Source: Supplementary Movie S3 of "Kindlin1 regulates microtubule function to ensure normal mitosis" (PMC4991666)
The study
The authors deplete the adhesion protein Kindlin1 (Kin1) from cultured human MDA-MB-231 breast cancer cells with siRNA, and delete it in mouse skin, to test what it does in cell division and in microtubule regulation.

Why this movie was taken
It is one example from live imaging that compares cells given Kin1 siRNA with cells given non-targeting siRNA. This cell received Kin1 siRNA, transfected 48 h before imaging. The cells stably express histone H2B fused to DsRed, which marks DNA; microtubules and the spindle are not labelled, and spindle position is only inferred from the chromosomes. Single greyscale panel, widefield fluorescence, 40× objective. The methods give one time point every 10 min for 8 h, with five Z planes 1 µm apart; this file is a short crop of 9 frames. No clock or scale bar is visible in the frames supplied.

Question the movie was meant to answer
How do the chromosomes of a Kin1-depleted cell behave as it goes through mitosis?

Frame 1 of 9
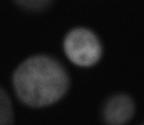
These are MDA-MB-231 breast cancer cells whose chromatin is marked by H2B-DsRed, a core histone built into nucleosomes, so we see DNA while the cytoplasm, adhesions and spindle stay dark. Normally, a cell entering mitosis condenses its duplicated chromosomes and dismantles its nuclear envelope. Spindle microtubules then capture the kinetochores and gather the chromosomes into a metaphase plate. The spindle checkpoint delays separation until kinetochores are properly attached. Kindlin1 is best known for binding integrin β tails and helping activate integrins at adhesions. Depleting it asks whether chromosome alignment and segregation also depend on it, with chromosome behaviour as the indirect readout of the spindle.

For now, the cells in view appear to be in interphase. Their nuclei are smooth-edged and rounded, with H2B spread throughout, so the envelopes are probably intact and no separate chromosomes or plate have formed. Darker patches in the smaller, brighter nucleus are probably nucleoli, which exclude most chromatin. Its brightness could reflect more compact chromatin, higher H2B-DsRed expression or better focus. The neighbouring nucleus is much larger and dimmer; it could be in G2 with replicated DNA, or polyploid, or simply flatter, and one frame cannot tell. Nothing yet shows an effect of Kindlin1 loss.

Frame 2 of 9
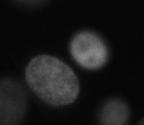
The larger nucleus appears to be still in interphase, or at most at the very start of prophase. It has gone from nearly round to oval and shifted toward its neighbour, probably because the cytoskeleton, which pulls and presses on the nucleus through its envelope, is rearranging as the cell moves or changes shape. Its H2B now looks finely granular inside a crisp, continuous border. That could be chromatin beginning to condense, but the edge sharpened too, so better focus may account for both. No distinct chromosomes are visible, and the smooth outline suggests the envelope is intact.

The smaller nucleus keeps its two probable nucleoli and also shifts, which argues against mitotic entry there, since nucleoli normally disperse in prophase. The larger nucleus remains dimmer even in sharp focus, so focus alone is unlikely to explain the brightness difference I noted earlier; expression, compaction or nuclear thickness are likelier. A Kindlin1 effect on mitosis cannot be judged yet.

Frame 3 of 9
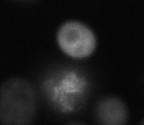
The larger cell has entered mitosis and is now probably in prometaphase. Its smooth oval nucleus has given way to a ragged cluster of brighter chromatin clumps, with fainter patches at either side. Losing that continuous border implies the nuclear envelope has broken down, as expected when CDK1 activity disassembles the lamina while condensins compact the chromosomes. Compaction packs more H2B into less area, and cell rounding probably thickens the mass too, so it looks brighter. The surrounding haze is probably out-of-focus chromosomes or soluble H2B-DsRed. This makes the granularity in the previous frame more likely to have been early condensation, and supports G2 for this nucleus at the start, without excluding polyploidy.

No plate has formed. Spindle microtubules are presumably capturing kinetochores now, but scattered chromosomes are normal this early, so they do not yet indicate a Kindlin1 defect; whether they gather over the coming frames will matter. The neighbour keeps its smooth outline and a prominent nucleolus, so it remains in interphase.

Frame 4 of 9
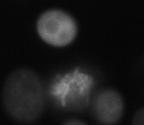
The mitotic cell is still in prometaphase, but its chromosomes are being gathered. The scattered clumps have drawn into a thick, arched band, and the faint patches at the sides have largely gone. Microtubule motors and growing fibres are probably pulling and pushing captured chromosomes towards the middle of a forming spindle. Individual condensed chromosomes or their arms now stick out, one from the outer side of the arch and a longer one from its inner side, so capture or alignment looks incomplete.

The arch surrounds a dimmer zone with a diffuse glow. This could be a tilted prometaphase ring around the spindle, chromosomes clustered around one pole, or a bent plate on a spindle with extra poles. With microtubules unlabelled, one view cannot separate these. If frames are 10 min apart, unaligned chromosomes are still within a normal timescale, so a Kindlin1 effect is not yet shown. The interphase neighbour keeps its nucleoli and has moved away, probably by migration.

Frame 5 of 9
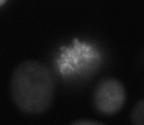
The mitotic cell remains in prometaphase: instead of tightening into a plate, its chromosomes now form a speckled mass about as long and as wide as the arch was. The long chromosome that hung inside the arch is no longer distinct, so it may have joined the mass or left focus, while a blunt projection persists on the outer side. The arch's hollow has partly filled, and a diffuse glow remains on that side, suggesting chromosomes at other depths. The speckles are probably condensed chromosomes or arms seen end-on.

The spindle may have rotated, showing a ring or plate more face-on, or the chromosomes may be failing to congress because of weak attachments or extra poles. At 10 min per frame, about 20 min have passed since prometaphase was first seen, so delay is not established. With no sister separation visible, the spindle checkpoint is presumably still active.

The mitotic cell has shifted further than the dim neighbours, perhaps because rounding loosened its adhesion; the brighter interphase neighbour has apparently migrated almost out of view.

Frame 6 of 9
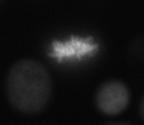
The mitotic cell has now gathered most of its chromosomes into a single, fairly straight band, so it is in late prometaphase or near metaphase. Kinetochores on opposite sides of each chromosome are probably being captured from opposite poles, and balanced microtubule forces hold them near the spindle's middle. The broad speckled mass has narrowed, its side glow has faded and H2B is brighter, as expected if the plate is viewed nearly edge-on, with chromatin stacked through depth. Spindle rotation and real congression could both contribute, so the previous frame's spread now looks less like failed congression. One band also favours a bipolar spindle, though clustered extra poles remain possible.

The plate is thick and ragged. Short projections on both faces and at its ends could be normal trailing chromosome arms or incompletely aligned chromosomes. No gap marks sister separation. About 30 min after prometaphase was first seen, at 10 min per frame, there is still no clear delay attributable to Kindlin1 loss.

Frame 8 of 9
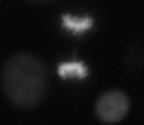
The cell held its chromosomes in one plate with no gap through frame 7. It has now satisfied or overridden the spindle checkpoint and is in late anaphase. Separase has presumably cut cohesin, letting kinetochore fibres and the elongating spindle pull the sisters apart. The plate has become two well-separated chromatin masses of similar size, their total H2B within about 10%. Each curves with its hollow side facing outward, as expected when chromosomes wrap around their pole. Two sets make the extra or multiple poles I considered unlikely, although poles clustered into two remain possible.

Segregation is not clean. Tapered chromatin trails from the inner face of each set into the gap, and only its thinnest middle part is near the noise. The authors' legend says this cell had lagging chromatids. A merotelic kinetochore, pulled from both poles, is a known cause of lagging (PMC6359495). The trailing shape could also be a bridge from incompletely untangled sisters or a dicentric chromosome. MDA-MB-231 cells show mitotic defects without this knockdown (PMC10035514), so one cell cannot assign the fault to Kindlin1 loss. At 10 min per frame, separation began 40–50 min after prometaphase was first seen, against 20–30 min in the one control cell filmed: perhaps slower, but no prolonged arrest.

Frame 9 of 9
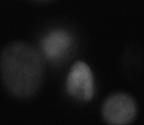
The cell has left mitosis and rebuilt two daughter nuclei, in late telophase or early G1. With CDK1 activity lost after anaphase, phosphatases presumably let chromatin decondense and the nuclear envelope and lamina re-form. The bright, hollowed chromatin masses have become larger, dimmer, smoother nuclei as the same H2B spreads out. One daughter has a cleft at the end facing away from its sister, perhaps left where chromosomes wrapped around the pole; a lobed envelope or a new nucleolus could also explain it. The other is dim because it is blurred: its total H2B signal is still within about 15% of its sister's, so there is no sign of grossly unequal DNA.

The pair has turned and moved, probably as the daughters respread. The trailing chromatin is no longer visible and no micronucleus can be seen, so it probably rejoined one or both nuclei, though blur around one daughter could hide a thin bridge or small fragment. Cytokinesis cannot be seen. Separated masses also became rounded nuclei within one frame in the control cell, so this pace of nuclear re-formation looks normal. Two nuclei formed, but a Kindlin1 effect needs comparison of many cells.

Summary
In mitosis, condensed chromosomes attach to spindle microtubules and align, and sister chromatids separate once the checkpoint is satisfied. H2B-DsRed shows the chromatin; the spindle is inferred. Times assume 10 min per frame from frame 1, which the movie cannot confirm.

The Kindlin1 siRNA-treated cell began with a large, smooth nucleus (0 min) that looked granular at 10 min, probably early condensation. By 20 min the nuclear outline had gone and ragged chromosome clumps indicated prometaphase. The chromosomes formed an arch with protruding arms or chromosomes at 30 min and a filled, speckled mass of similar size at 40 min. By 50 min they formed a thick, ragged band, near metaphase, and the plate was still intact at 60 min.

At 70 min two separated chromatin masses with nearly equal H2B showed late anaphase, with faint chromatin trailing between them. By 80 min smoother, dimmer chromatin indicated two re-forming daughter nuclei, a pace also seen in the control cell. Cytokinesis was not visible.

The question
Partly answered. In this cell the chromosomes condensed, spent several frames in irregular arrangements (frames 3–5), gathered into a ragged plate (frames 6–7), separated into two sets (frame 8) and formed two nuclei (frame 9). Kindlin1 siRNA therefore did not prevent alignment or two-way segregation here, although residual protein was not measured.

Segregation was imperfect: chromatin trailed into the anaphase gap, and the authors' legend presents this cell as an example with lagging chromatids. The gap in the control cell held no such chromatin.

Nominally, the plate appeared 30 min and anaphase began 40–50 min after prometaphase was first seen. The control cell, which also passed through an open arch, needed 10 min and 20–30 min. This hints at slower alignment without a long arrest, but one cell of each kind, sampled every 10 min, cannot show that Kindlin1 loss caused the difference.

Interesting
1. The chromosome array changed from arch to filled mass to edge-on band (frames 4–6). The spindle may have rocked or tilted, perhaps because cortical or adhesion cues were weak; ordinary congression and changing view are alternatives, and an arch alone is not abnormal. The change is clear, the cause uncertain. Label tubulin and spindle poles, image in 3D every minute, and compare control, Kindlin1-depleted and rescued cells.

2. Faint chromatin trailed between the separating sets in frame 8 and was not visible in frame 9. It could be lagging chromatids held by merotelic attachments, or a chromatin bridge; its presence is clear beside each set, but continuity across the middle is uncertain. Stain centromeres, kinetochore fibres, PICH and BLM in fixed anaphases, and score lagging chromatids, bridges and micronuclei against controls.

3. In frame 9 one daughter is blurred while its sister is sharper and clefted. Both sets were about equally sharp in frame 8, so the height difference probably arose after anaphase, perhaps from uneven respreading, rather than from a strongly tilted division. The cleft may mark where the pole was. The focus difference is clear; its meaning is uncertain. Measure spindle tilt in Z-stacks, label the lamina and centrosomes, and follow respreading.

